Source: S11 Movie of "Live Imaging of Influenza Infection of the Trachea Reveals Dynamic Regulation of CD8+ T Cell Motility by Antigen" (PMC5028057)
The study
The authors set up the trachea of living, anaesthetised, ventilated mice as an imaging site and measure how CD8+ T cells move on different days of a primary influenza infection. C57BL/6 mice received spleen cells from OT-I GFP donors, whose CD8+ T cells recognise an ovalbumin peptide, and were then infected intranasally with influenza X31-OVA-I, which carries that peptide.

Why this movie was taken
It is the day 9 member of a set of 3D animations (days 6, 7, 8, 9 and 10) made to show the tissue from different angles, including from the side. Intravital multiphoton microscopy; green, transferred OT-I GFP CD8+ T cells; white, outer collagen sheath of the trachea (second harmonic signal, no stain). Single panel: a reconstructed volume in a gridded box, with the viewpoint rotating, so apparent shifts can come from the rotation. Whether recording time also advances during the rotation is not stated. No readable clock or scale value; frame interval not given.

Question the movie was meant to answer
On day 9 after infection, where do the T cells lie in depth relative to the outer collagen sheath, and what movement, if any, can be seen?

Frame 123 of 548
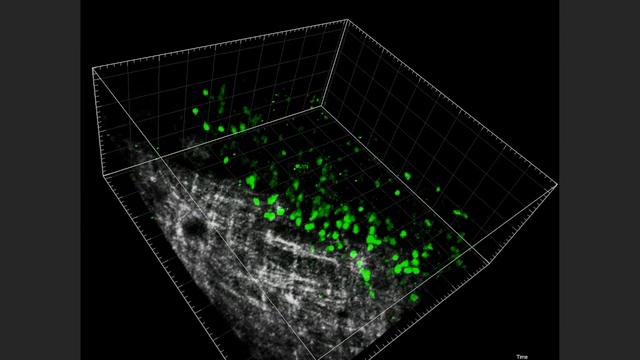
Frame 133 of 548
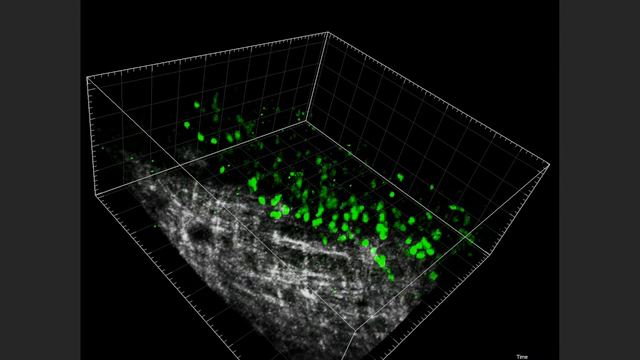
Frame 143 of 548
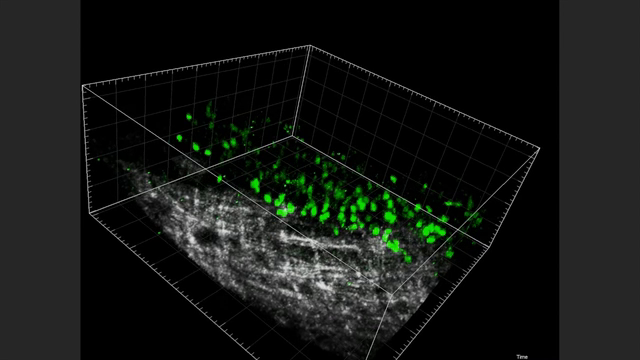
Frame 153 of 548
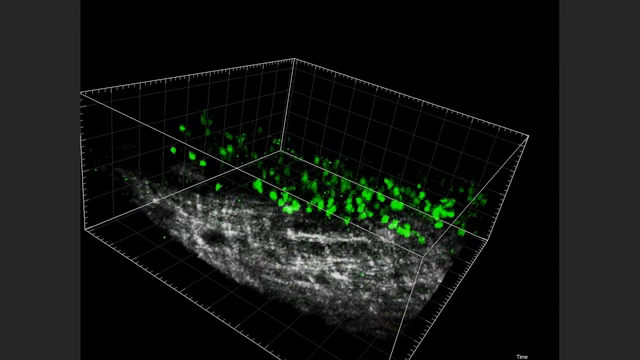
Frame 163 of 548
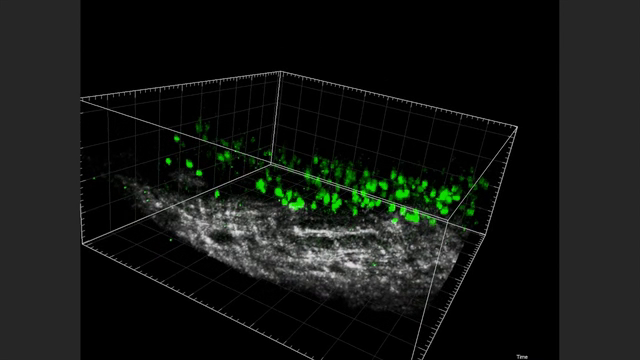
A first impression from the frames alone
The lasting T-cell cluster may sit on a collagen wisp that projects from the sheath into the T-cell layer. Seen: in the tilting views (frames 123-163) a small group near the bundle's far end overlaps a pale collagen patch. In side view (195-289) a large GFP body occupies the lower edge of the band with a short pale strand just below it. From 339 to 545 the cluster that loosens and tightens keeps this place, and the strand is visible directly beneath it in 389, 417 and 431. Inference: the group that first looked like a collagen contact and the later cluster core may be the same site, with neighbours changing around a fixed anchor. The wisp could be the collagen coat of a small vessel or perichondrium. Perivascular niches with antigen-presenting cells are known T-cell meeting places in other inflamed tissues. Alternatives are leftover antigen, one dying cell, or chance overlap along the line of sight.

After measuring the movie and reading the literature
T-cell cluster on collagen strand is overlap
From the side, a lasting clump of T cells seems to sit on a small collagen strand, but a top view of the same recording shows one parked position about 30 micrometres from the strand plus moving cells that line up with it.

Limits first: one strand in one recording, two views that cannot separate every cell in crowded places, no proof that one cell stays put for the hour, and no vessel or antigen-presenting-cell label. Causes are untested.

The first reader saw a lasting clump of T cells above a pale strand and proposed that the strand anchors it. The strand is real, above background at 50 of 50 time points. The anchoring is not supported.

The movie rotates one frozen volume, then plays time from about frame 323 with a fixed side view. Following 97 cells through the rotation gave their 3D positions with 0.2 px median error. The strand was placed by the same geometry. In the first volume the apparent large body is two cells: B, about 8 um from the strand's upper part, and A, about 30 um away almost along the line of sight. The group at the bundle's lower-right end is another site, about 140 um off.

The decisive test is movie S5, the same recording face on, with a clock and scale bar. The reconstruction lands on it with 0.57 px median offset for matched cells. With drift corrected and green required in both views, A's place is filled at 50 of 50 points, B's at 16, and places just above the strand at 9 and 12. Among 65 first-volume cell positions the median is 36%, and 38 are filled at least as often as B. So the strand's top is no special dwelling place, though no emptier than usual either. The side-view clump separates into two or more depth pieces at 49 of 50 points, with a piece at A every time and a median span of 48 um.

Some results go the other way. Clump signal comes within 8 um of the strand top at 36 points and within 4 um at 13, so brief contacts are likely. A second lasting position lies 15 um from the strand base. Time-shuffled pairing fills B's place as often (14-16 of 50) as true pairing, so at B the en face view carries the weight: 38% filled, tip 22%, median position 48%.

The best account is one lasting T-cell position with mobile neighbours passing in front and behind, some near the strand. Ten of 65 positions are as lasting as A. The paper already describes arrested cells beside locally active ones on day 9 (Figs 5D and 6D). T cells crawling on collagen in influenza-infected lung are known (PMC3606384). What remains is a caution about reading contacts from the side view.

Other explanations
(1) Wisp anchors the clump while neighbours change, about 4%. For: strand present 50/50, side view above it nearly always green. Against: strand-top places filled 9-12 of 50 and nearest piece centre within 11 um at only 14/50; en face the tip is mostly empty (22%).
(2) Brief contacts with the wisp, in addition to overlap: likely, about 80%. For: B about 8 um away in the first volume; visits around points 5-10 and 18-22; green within 4 um at 13/50. Against: not above typical positions (38 of 65 at or above B).
(3) A lasting cell held at the wisp's base (track 54), about 5%. For: 50/50 at 15 um centre distance. Against: contact not shown; 10 of 65 positions are equally lasting.
(4) Perivascular niche: cannot tell. No vessel or CD11c label in S11. S1 (day 7, another sample) has vessels between sheath and T cells.
(5) Leftover antigen or a dying cell holding A: cannot tell; untested.
(6) Rendering or bleed-through making the strand, about 3%. Against: visible without green over it, consistent 3D position.

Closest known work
PMC5028057 (opened): same recording; arrested plus locally moving day 9 cells; this site not discussed. Nearest other: PMC3606384 (opened, passages): in influenza-infected explanted lung, CD8 T cells associate with DC clusters on days 6-8 and crawl along second-harmonic collagen fibres with brief DC contacts on days 10 and 14; DCs labelled there, and the passages read describe no fixed collagen anchor. PMC5063845 (opened, passages): review of matrix cues for T-cell motility. PMC6440485 (abstract only): T cells arrest or cluster inside lymphatic capillaries in inflamed skin. Nothing new is left beyond the correction that this clump is an overlap.

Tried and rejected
Opposite tilt in the 3D fit: 1.06 px median, rejected. Min-projection volume: collagen too smeared to place the wisp; patch matching used. Side-view persistence: not evidence, other loci reach 1.0. First two-view occupancy without drift correction (A 0.76, B 0.20, median 0.16) replaced by the corrected one. My first statement that the wisp site is emptier than typical is withdrawn: it is no fuller than typical. Two-view occupancy at B: no better than time-shuffled. S11 drift is rough because static grid lines disturb correlation (one outlier), so it was median-filtered.

